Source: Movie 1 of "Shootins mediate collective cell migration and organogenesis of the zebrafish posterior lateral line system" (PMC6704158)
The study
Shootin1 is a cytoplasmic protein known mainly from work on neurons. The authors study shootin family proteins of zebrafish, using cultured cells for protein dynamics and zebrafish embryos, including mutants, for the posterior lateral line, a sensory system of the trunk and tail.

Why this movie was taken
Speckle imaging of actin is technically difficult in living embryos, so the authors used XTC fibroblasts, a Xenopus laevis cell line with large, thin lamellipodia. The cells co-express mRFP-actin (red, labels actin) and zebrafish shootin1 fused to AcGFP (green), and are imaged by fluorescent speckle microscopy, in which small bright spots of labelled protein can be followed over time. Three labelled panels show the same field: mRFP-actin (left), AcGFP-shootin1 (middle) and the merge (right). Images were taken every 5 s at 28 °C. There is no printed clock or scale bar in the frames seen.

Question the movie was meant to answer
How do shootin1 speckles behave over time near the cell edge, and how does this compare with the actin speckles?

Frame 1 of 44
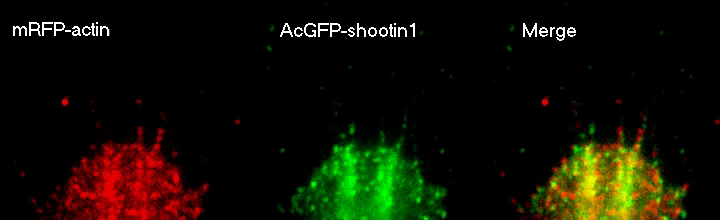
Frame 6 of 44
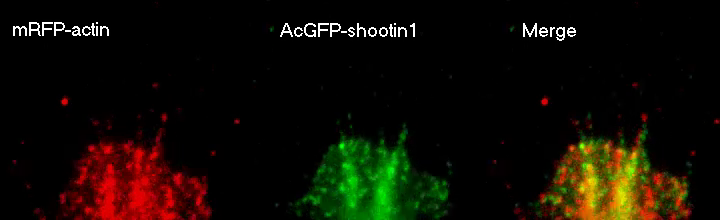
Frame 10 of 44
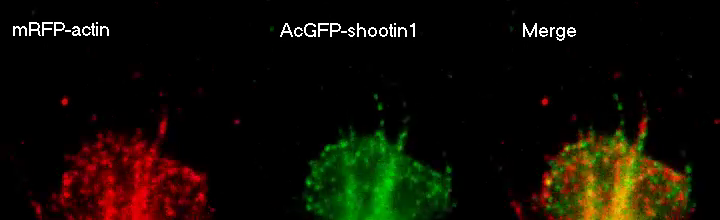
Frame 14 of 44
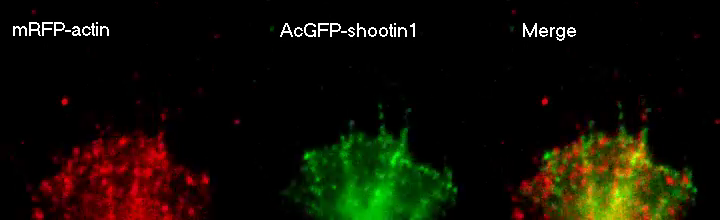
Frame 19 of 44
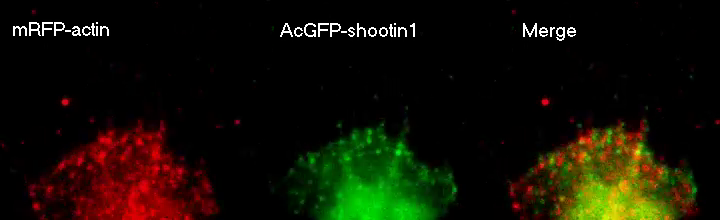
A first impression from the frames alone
Zebrafish shootin1 puncta ride the actin retrograde flow in a non-neuronal cell. Seen: shootin1 puncta step toward the cell body in the spikes and sheet, in the same direction as actin speckles and at a similar pace. From my earlier notes, the central pattern moves at about 85-90% of actin's pace, and both slow together later. Known: shootin1 is a clutch component in neurons, and free molecules would blur rather than drift. Inference: the link between shootin1 and the actin network works in fibroblasts and for the fish protein, so it does not need a neuron-specific setting. This answers the movie's question but shows neither direct binding nor traction.

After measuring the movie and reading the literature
Fish shootin1 rides the actin flow in fibroblasts
In the one frog fibroblast filmed, small spots of zebrafish shootin1 drift from the cell edge toward the cell body in the same direction and at about the same speed as spots of actin, which is what the authors made the movie to show and what they report.

At the front of a spreading cell, actin filaments grow at the edge and slide back toward the cell body. The question is whether zebrafish shootin1, related to a protein studied mainly in neurons, slides with them in a frog fibroblast. In the one cell filmed, it does. What cannot be tested comes first: there is no tag-alone, binding-dead or stopped-flow control, so attachment is inferred.

Of tracked spots, 295 of 342 for actin and 243 of 270 for shootin1 go rearward. The sign flips in reversed time and vanishes in shuffled frames. Pattern displacement agrees in the central sheet and left flank, and at short lags in the spikes, where shootin1 fails at the longest lag. Kymographs show parallel streaks in both colours. A dot outside the cell stays put, and the edge advances while the spots retreat, so drift and retraction are excluded. Few green spots sit on red ones (10.7%, against 7.6% for frames 15 apart), so bleed-through is unlikely. Both populations slow, by about 40% by correlation and 25% by tracks.

The first reader's finer number, 85-90% of actin's pace, is not secure. Raw correlation and long tracks give about 0.8-0.9; background-subtracted estimates give 0.92-0.96; all-track estimates give 1.14-1.18. Static green background explains part of the lower values: adding it to actin slowed actin by only 3-11%. I treat this as no demonstrated difference, with a small slip not excluded.

The sister proteins give mixed support. Shootin3 goes rearward, with tracks matching actin but correlation showing it faster. Dim shootin2 is clearly slower in plain measurements (matched ratio 0.22) and agrees only after background removal.

The best explanation is that shootin1, directly or through a partner, is held on the moving network. Seen is co-motion; binding, adhesion coupling and force are untested. Independence from a neuronal setting is supported only for an overexpressed protein riding the flow in this cell.

None of this is new. The paper states it, measures 1.56 and 1.57 um/min on 51 speckles each, and shows this very cell in Fig. 2a with speeds in Fig. 2d. It credits an earlier report with the same behaviour of mammalian shootin1a in these cells, which I could not open. A 2025 paper finds similar actin and shootin1b speeds in dendritic cells. The observation is real, expected and already reported.

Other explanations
1. Stage drift or cell retraction: excluded. The off-cell dot is fixed (0.02 px/frame) and the edge advances at about 0.5 px/frame, opposite to the spots.
2. Red-to-green bleed-through: about 3%. Only 335 of 3124 green spots (10.7%) lie within 2 px of a red spot, against 7.6% for frames 15 apart; with the 3 px sideways shift that best matches the channels, 13.2% against 9.8%.
3. Passive sweeping of membrane or cytoplasm, or an aggregate of the tag: about 5-7%. Untested without AcGFP alone; free protein should blur rather than stay in compact spots.
4. Partial slippage (shootin1 at about 85-95% of actin speed): about 10%, compatible with rival-free attachment that is transient. For: raw correlation, and 0.87 in long tracks. Against: intervals including 1 after background removal and for tracks of at least 6, 8 and 10 points; above 1 for all tracks. I tested whether static green background explains it: adding the mean green image to actin lowered actin's speed by only about 3% at equal strength and 11% at double strength, so it explains part and not clearly all.

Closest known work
Nearest: PMC6704158 (source, opened): same cell, claim and measurement; nothing is left as new.
PMC12533206 (passages opened): actin 1.7 and shootin1b 1.8 um/min in dendritic cells; non-neuronal, mammalian and later, with traction data.
PMC6080949 and PMC10875621 (passages opened): shootin1a clutch coupling in neurons.
Not opened: the earlier report of mammalian shootin1a in XTC fibroblasts, credited by the source to its ref. 31. Shimada 2008 and Kubo 2015 are the candidates; the ids I guessed for them are not in the open collection.

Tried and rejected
Slower shootin1 as a demonstrated slip: method dependent. My own first account, that static glow fully causes the slower value: the added-glow test supports only part of it. Shootin2 as a non-rider: low plain ratios, but agreement after background removal in a noisy channel, so undecided. Same-spot co-localisation: barely above the 15-frame-apart baseline. Literature searches found no other fibroblast report of shootin1 flow besides the source.

